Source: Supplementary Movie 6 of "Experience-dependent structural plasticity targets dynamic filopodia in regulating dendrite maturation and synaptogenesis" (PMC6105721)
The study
The authors film dendrites of ventral lateral neurons (LNvs), which receive input from the larval photoreceptors, in intact brain explants, and test how age, light exposure and selected genes affect their branches.

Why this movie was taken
It is the standard light:dark (LD, 12 h:12 h) condition, for comparison with larvae raised in constant light or constant darkness. One LNv (soma and dendrites) at 120 h after egg laying (late third instar) is labelled with membrane-tagged CD8:GFP, shown in red. White spots are branch tips, marked manually and tracked in 3D; thin lines are their tracks, coloured by time (colour bar, top right). Each frame is a maximum projection of a two-photon stack. Ten frames, 1 min apart, are played twice, so the jump back midway is a replay. The clock's last digit counts frames (0 to 9), that is, minutes, although it looks like seconds. Scale bar 5 µm.

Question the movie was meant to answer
What, if anything, do the dendritic branch tips of an LNv from an LD-raised larva do over about ten minutes?

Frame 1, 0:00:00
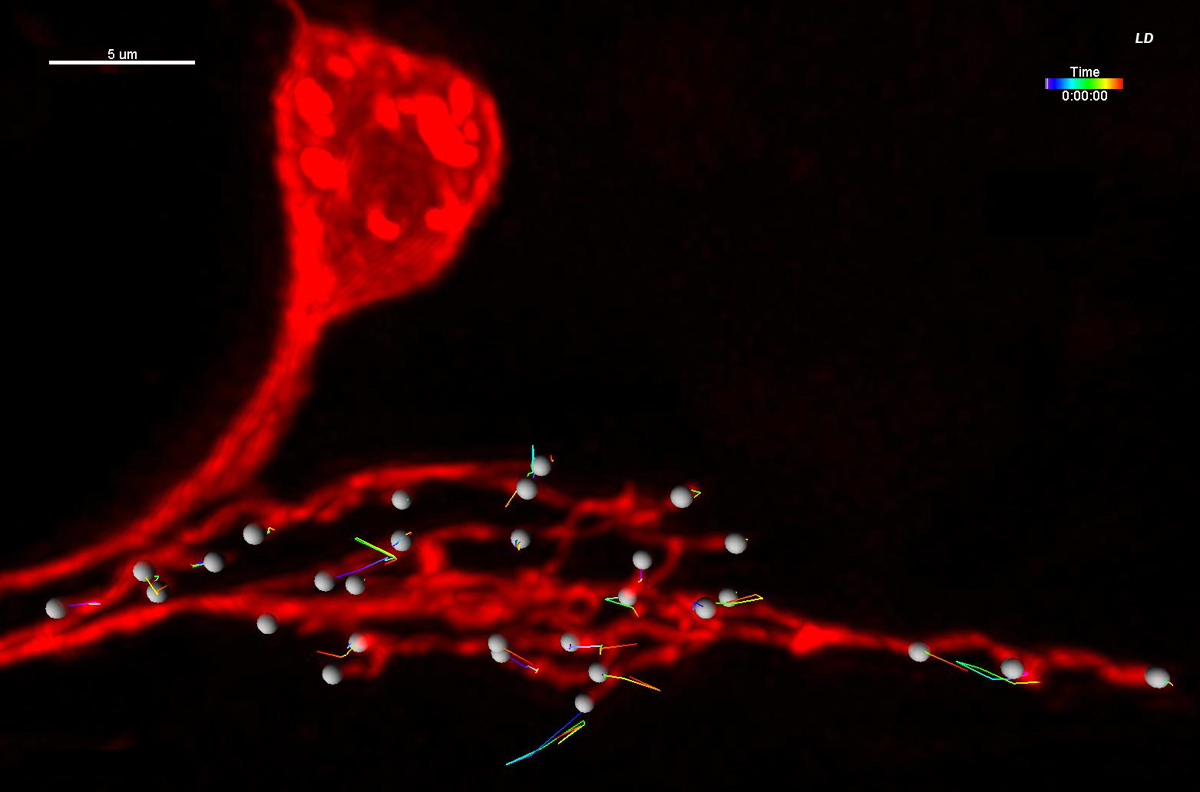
This ventral lateral neuron (LNv) is a clock neuron that relays light information: its dendrites collect input from the larval photoreceptors, mainly through acetylcholine, and from other work its axon carries output, including the neuropeptide PDF, to the dorsal brain. CD8:GFP outlines its membranes. The soma has a dim centre, probably the nucleus, ringed by intense clumps that are probably ER, Golgi or other secretory membrane loaded with the overexpressed marker. A single thick neurite leaves the soma and runs out of view; the dendrites enter from the same side as a loose bundle of roughly parallel shafts with short side branches, and one long branch reaches well beyond the rest.

By late third instar the arbor is large and already receives synaptic input, so the question is whether its ends are fixed or still being remodelled. In other neurons, actin-driven extension and retraction lets tips sample partners, while synaptic contacts and microtubules stabilise branches.

At this starting point, over two dozen marked tips lie along and at the ends of the shafts. Their full tracks are already drawn: many are tiny, but a few span about 2–3 µm, some doubling back. This previews a mixture of near-stationary and motile tips, but no movement can be seen yet.

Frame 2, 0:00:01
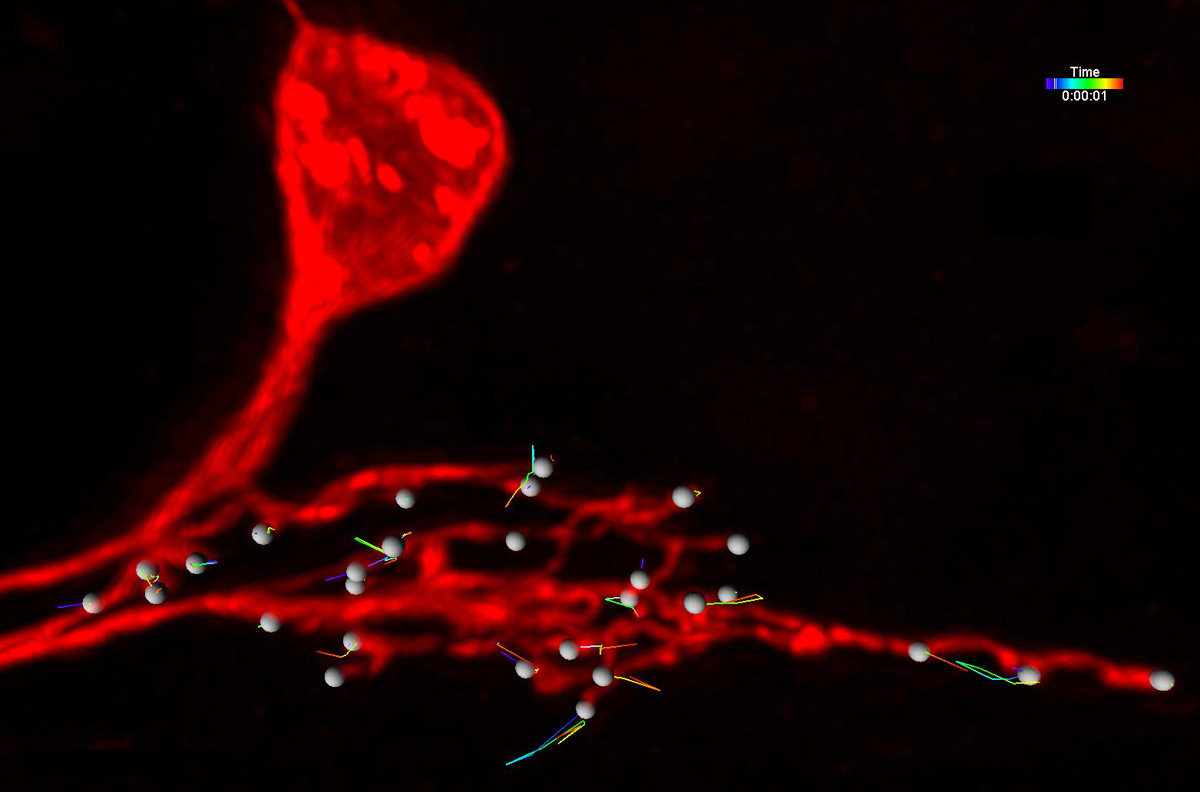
The LNv is remodelling the ends of its dendrites while leaving their framework in place. Within one minute, three marked tips move roughly 1 µm: one near the base of the arbor, one alongside the upper shafts and one under the bundle. Three others move about 0.6 µm, while most barely shift. The three largest movements all run roughly distally, but a basal neighbour moves the opposite way, a tip above the bundle draws in toward it, and the main shafts and the end of the longest branch hold, so tissue drift cannot explain them.

The basal tip moves toward its apparent parent shaft, probably a retraction; other directions are harder to assign because thin twigs overlap in projection. One of two adjacent tips under the bundle is unmarked here, so it is either briefly unresolved or missed. Local actin assembly and disassembly could work this fast, while microtubules probably support the steady shafts, though neither is labelled.

In the soma, marker-rich clumps change shape and arrangement within a stable outline, perhaps through organelle movement, although a slight focus shift could contribute.

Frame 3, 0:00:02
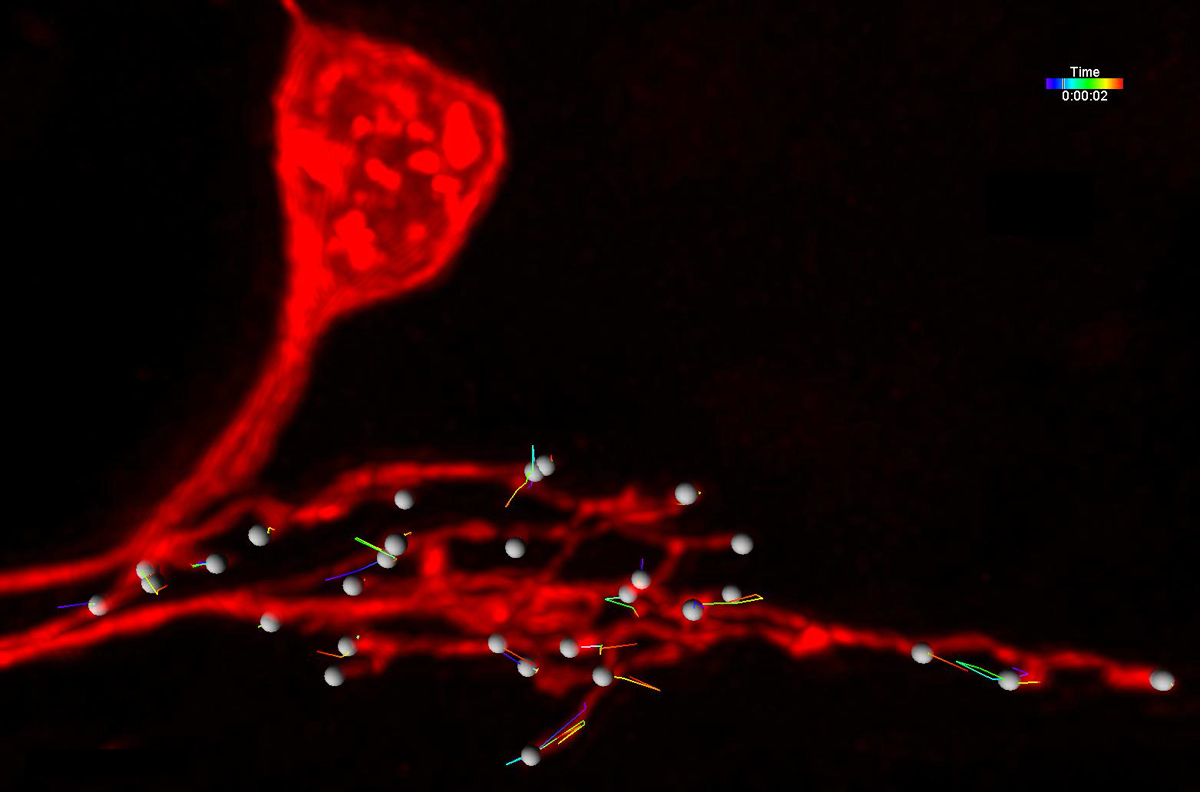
The LNv extends one of its terminal branches quickly: the tip hanging below the bundle advances about 2.4 µm away from the shafts in a minute, the fastest movement so far. CD8:GFP now traces a thin process behind it, so membrane really has extended into the surrounding neuropil. A thin protrusion growing at this speed is probably driven by actin polymerisation, perhaps filopodium-like, with too little time to tell whether microtubules or a synapse will stabilise it.

Each tip follows its own course. The one beside the upper shafts continues about another 1.2 µm in its earlier direction, the basal tip almost stops, and its neighbour swings back by about 0.7 µm. A tip on the long branch shifts about 0.7 µm toward the arbor, with a short stub of membrane beside the bend in its shaft, so it may be a side twig starting to grow backward. This favours local control over a cell-wide push or tissue drift. The tip under the bundle that was unmarked a minute ago is marked again exactly where it first lay, so it is not a new twig. Most other tips and the main shafts hold.

Clumps in the soma rearrange again, but organelle movement still cannot be separated from a focus shift.

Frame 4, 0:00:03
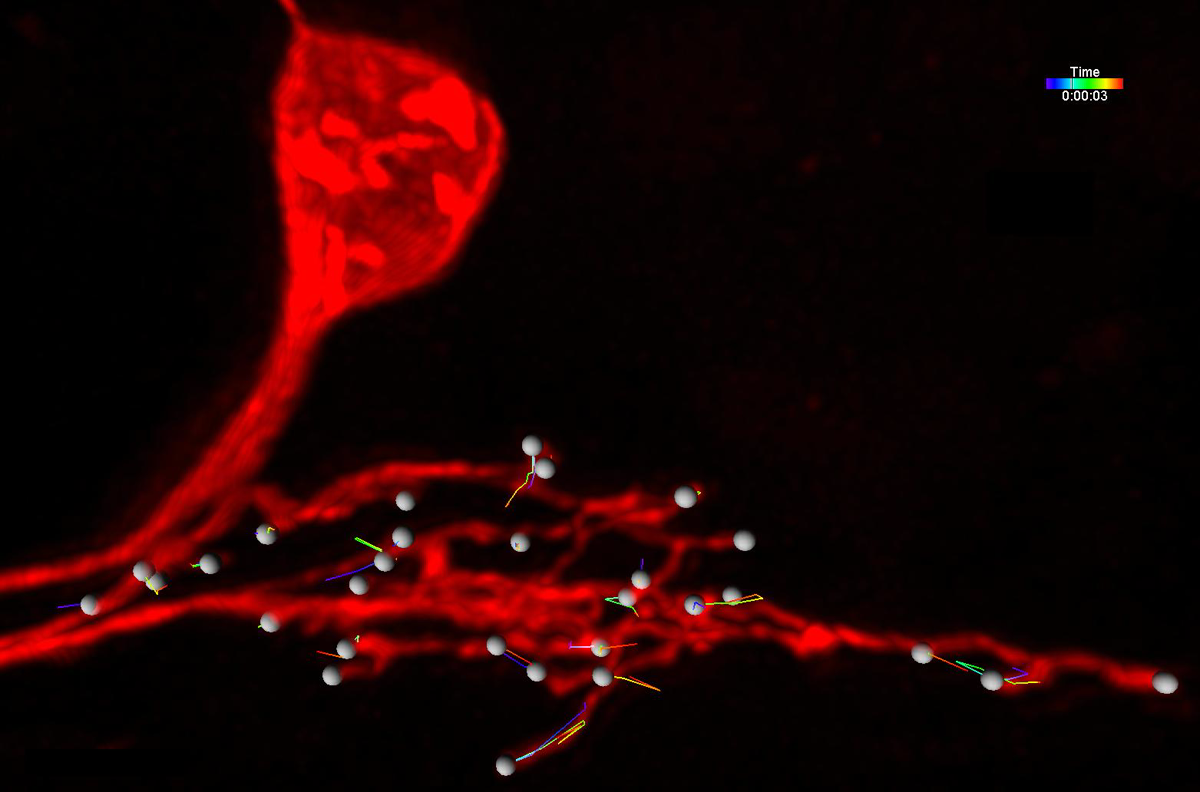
The LNv keeps the dangling branch growing, but more slowly: its tip advances another 1 µm or so, against about 2.4 µm in the minute before, with a thin CD8:GFP-labelled process still behind it. Net actin assembly at the tip may be falling, or the tip may be meeting resistance; one interval cannot tell these apart.

Other twigs become active. A tip beside the uppermost shaft, previously close to it, moves about 1 µm outward, probably extending, since faint membrane lies nearby. A tip in the lower bundle shifts about 1.1 µm distally, though overlapping branches hide whether it grew or retracted. The tip on the long branch moves another 0.6 µm toward the arbor, and labelled membrane now joins it to the bend in its shaft: this is a backward-pointing side twig growing, not the branch retracting. The tip beside the upper shafts that had been moving steadily nearly stops. Activity therefore passes between tips in short bursts, as expected of local control, while the shafts and the end of the longest branch hold.

Somatic clumps look fewer and larger, but fusion cannot be inferred from this projection.

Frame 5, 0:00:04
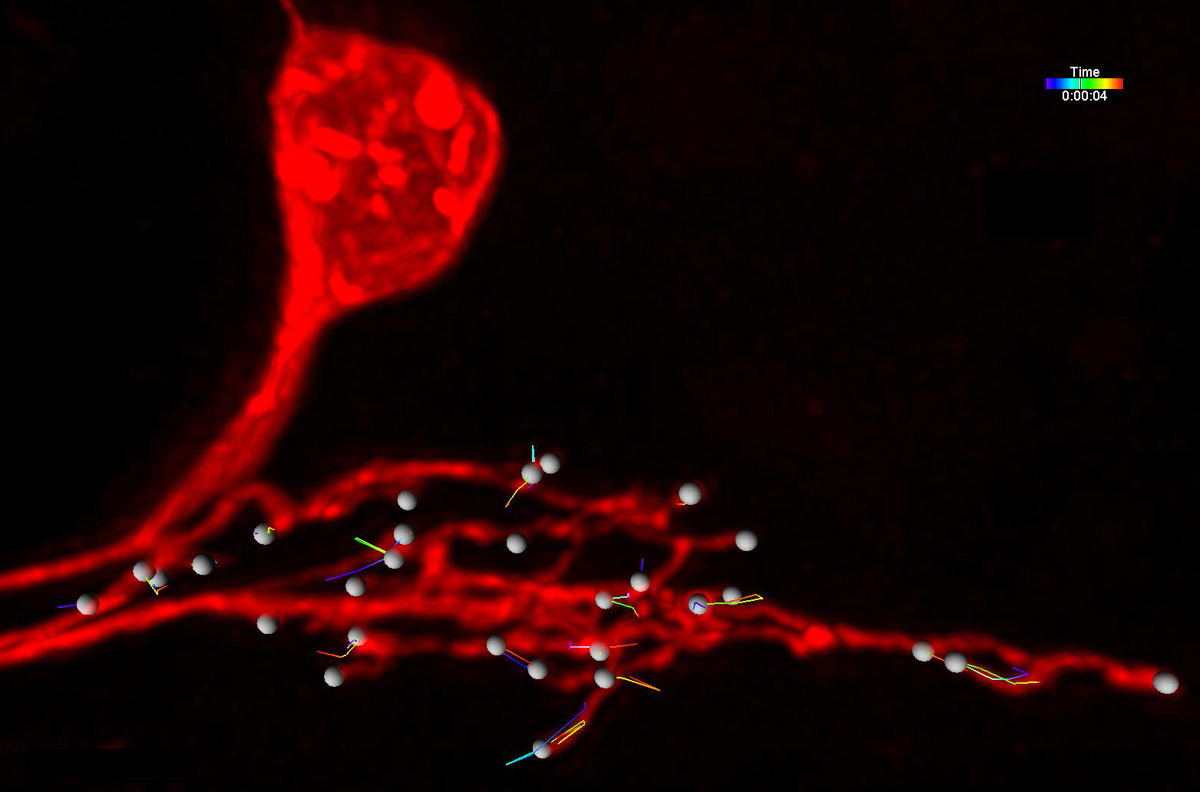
The LNv now pulls back two twigs it had just extended while pushing out a third. The branch hanging below the bundle, which grew for two minutes, loses roughly 1.4 µm, and its CD8:GFP-labelled process shortens with the tip, so this is real retraction. The twig beside the uppermost shaft gives up nearly all of the 1 µm it gained a minute ago. Such quick reversals suggest that neither extension had been stabilised; local actin disassembly or rearward pulling probably outweighs polymerisation, though actin is not labelled. This fits exploratory sampling, but no contact or partner is visible.

The side twig on the long branch instead speeds up, extending about 1.4 µm back toward the arbor. Its labelled process now runs from the bend in the shaft as a separate strand below it, with a dark gap between them, so this is growth. A tip inside the bundle shifts about 0.8 µm proximally and one in the bundle's lower, proximal part about 0.6 µm. Most tips, the shafts and the far end still hold, so reversal is local.

Somatic clumps rearrange again, their cause still unresolved.

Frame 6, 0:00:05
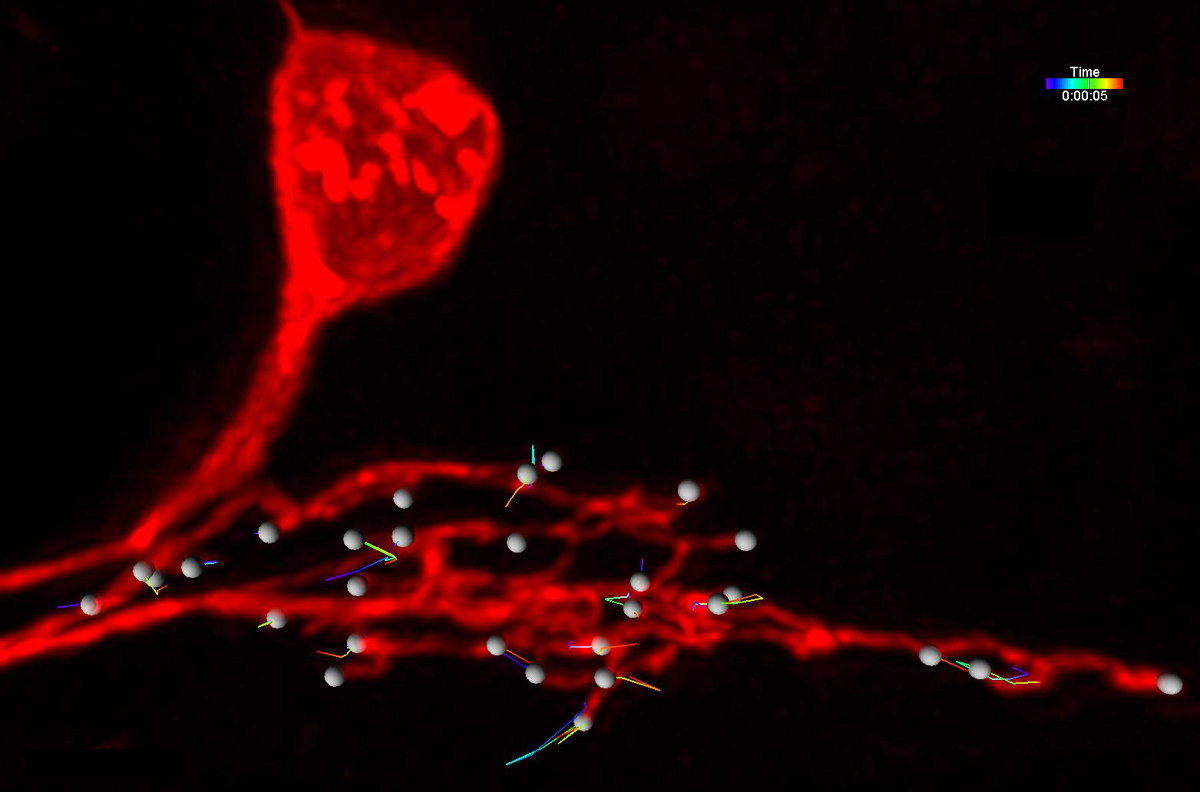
The LNv almost completely withdraws its dangling branch. The tip retracts a further 1.7 µm or so, faster than the minute before, and ends about 0.65 µm from where it started. The CD8:GFP-labelled process shortens with it, leaving no visible membrane along the abandoned path. About four minutes of growth and withdrawal have thus added little length, as expected of a probing twig that was never stabilised. Net actin loss or rearward pulling probably continues at this tip.

Other tips also reverse. The side twig on the long branch, which had been extending toward the arbor, now shortens by about 0.8 µm, its labelled strand drawing back toward the bend. The tip beside the upper shafts swings back proximally by about 1.6 µm after its earlier distal run, into a place where no membrane can be made out, so growth or retraction cannot be assigned. One inside the bundle moves distally by 1 µm, undoing its last shift, and one in the distal bundle by 0.7 µm; overlapping membrane hides what these do. The withdrawn twig on the uppermost shaft stays put, and the main shafts and far end hold.

Somatic clumps rearrange again without an obvious link to tip activity.

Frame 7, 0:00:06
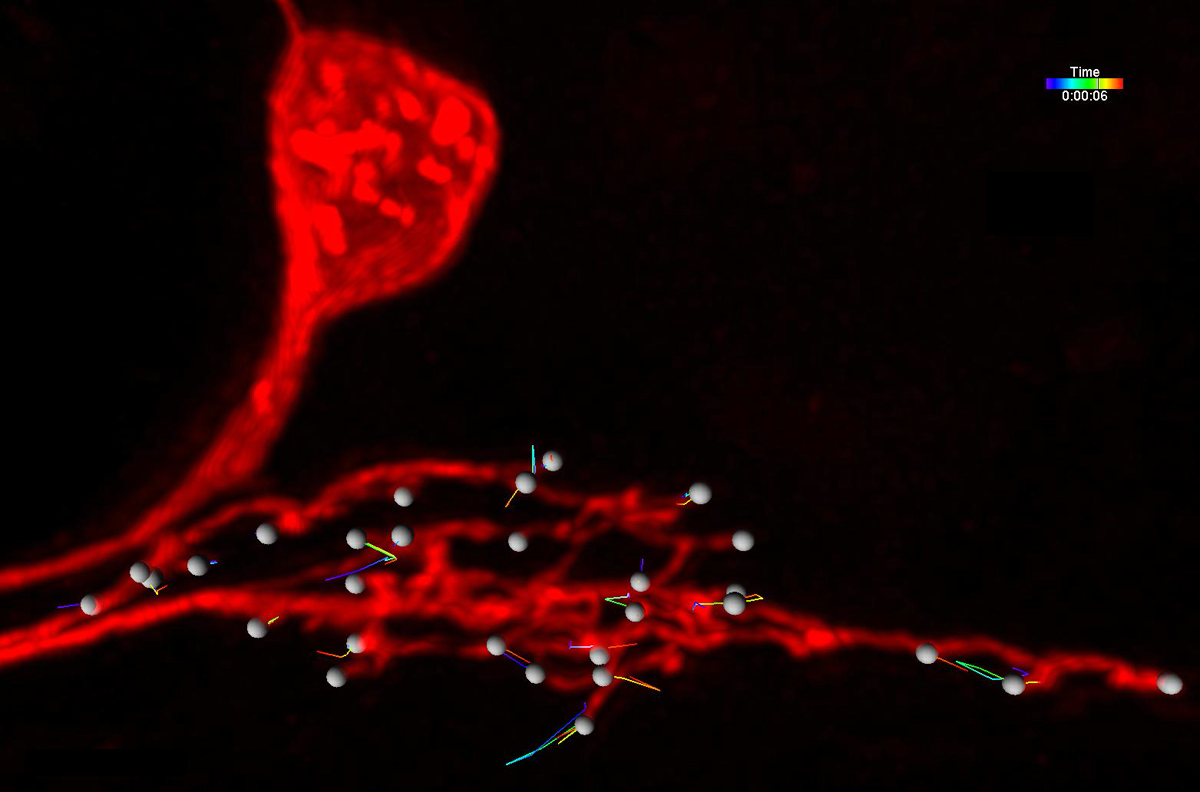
The LNv lets its dangling branch rest after withdrawal: the tip stays within about 0.1 µm of where it stopped, beside a short CD8:GFP-labelled stub, so growth and retraction here are probably near balance. Activity is now strongest on the long branch, where the backward-pointing side twig retracts another 1.3 µm or so toward the bend it grew from. The strand it had laid beneath the shaft is gone, so within two minutes it has withdrawn the 2 µm or so it extended over the two minutes before, another excursion with little net gain. Two tips on different parts of the arbor thus run through the same grow-and-withdraw sequence, slightly out of step.

A twig near the arbor's base shifts about 0.8 µm proximally and one in the distal bundle about 0.5 µm distally; most others hold, including the tip beside the upper shafts. The framework mostly persists, but the uppermost shaft's bend near its base flattens slightly, so shafts can flex.

A marker-rich spot appears in the neurite below the soma. It may be a membrane carrier leaving the cell body, but one frame cannot exclude a focus change.

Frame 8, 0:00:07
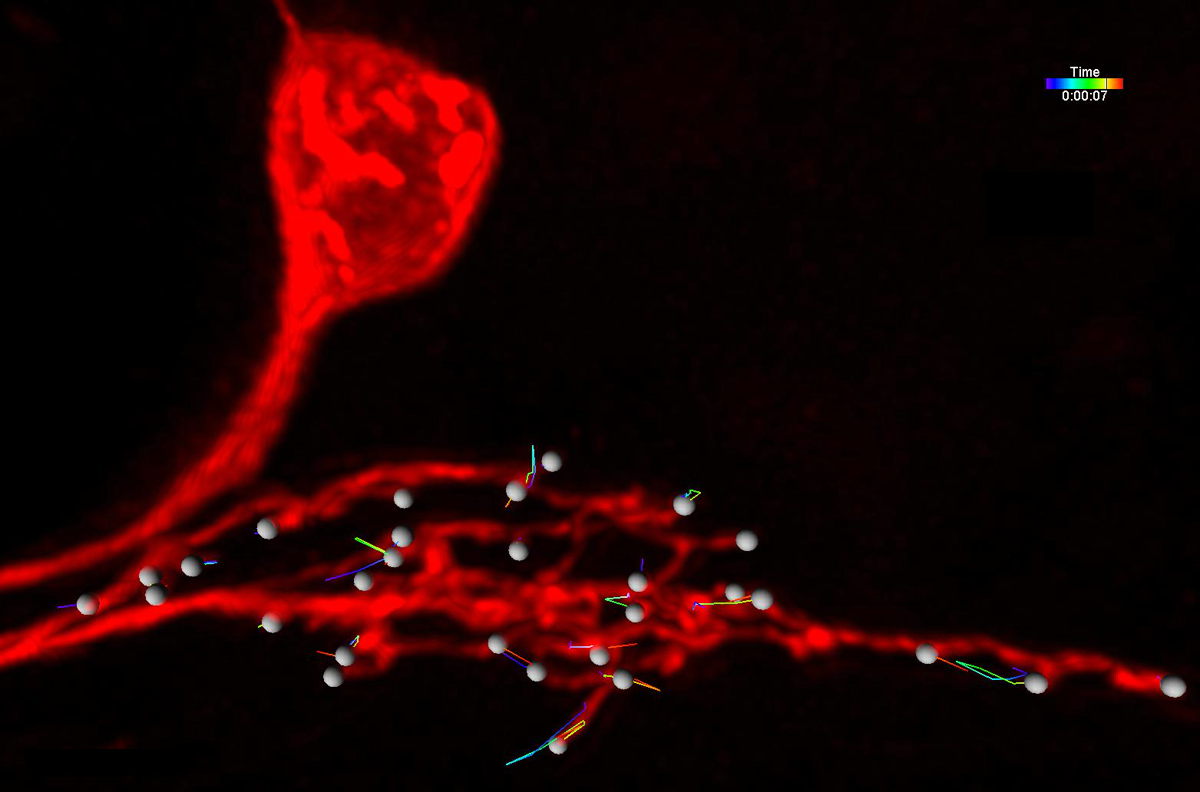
The LNv regrows the dangling branch it had just withdrawn: after a minute at rest its tip advances roughly 1.1 µm along nearly the same line as before, with the CD8:GFP-labelled process lengthening behind it. The earlier withdrawal was therefore a pause, not elimination. The stub probably keeps the machinery to restart actin polymerisation, and may repeatedly probe the same patch of neuropil, though no partner is visible.

This is the busiest minute so far: nine of the 29 tips move 0.5 µm or more. The one beside the upper shafts returns distally by about 1.4 µm, cancelling its swing two minutes ago, one in the distal bundle advances about 1 µm, and one on the underside of the bundle, still until now, starts moving distally by 0.7 µm. The tip at the end of the uppermost shaft moves back about 0.7 µm. The side twig on the long branch finishes retracting, by 0.8 µm, and now rests against the bend in its shaft. The other tips barely move and the main shafts hold.

The spot in the neurite is gone; fast transport out of view or a focus change could explain this. Somatic clumps now look longer, still without a clear cause.

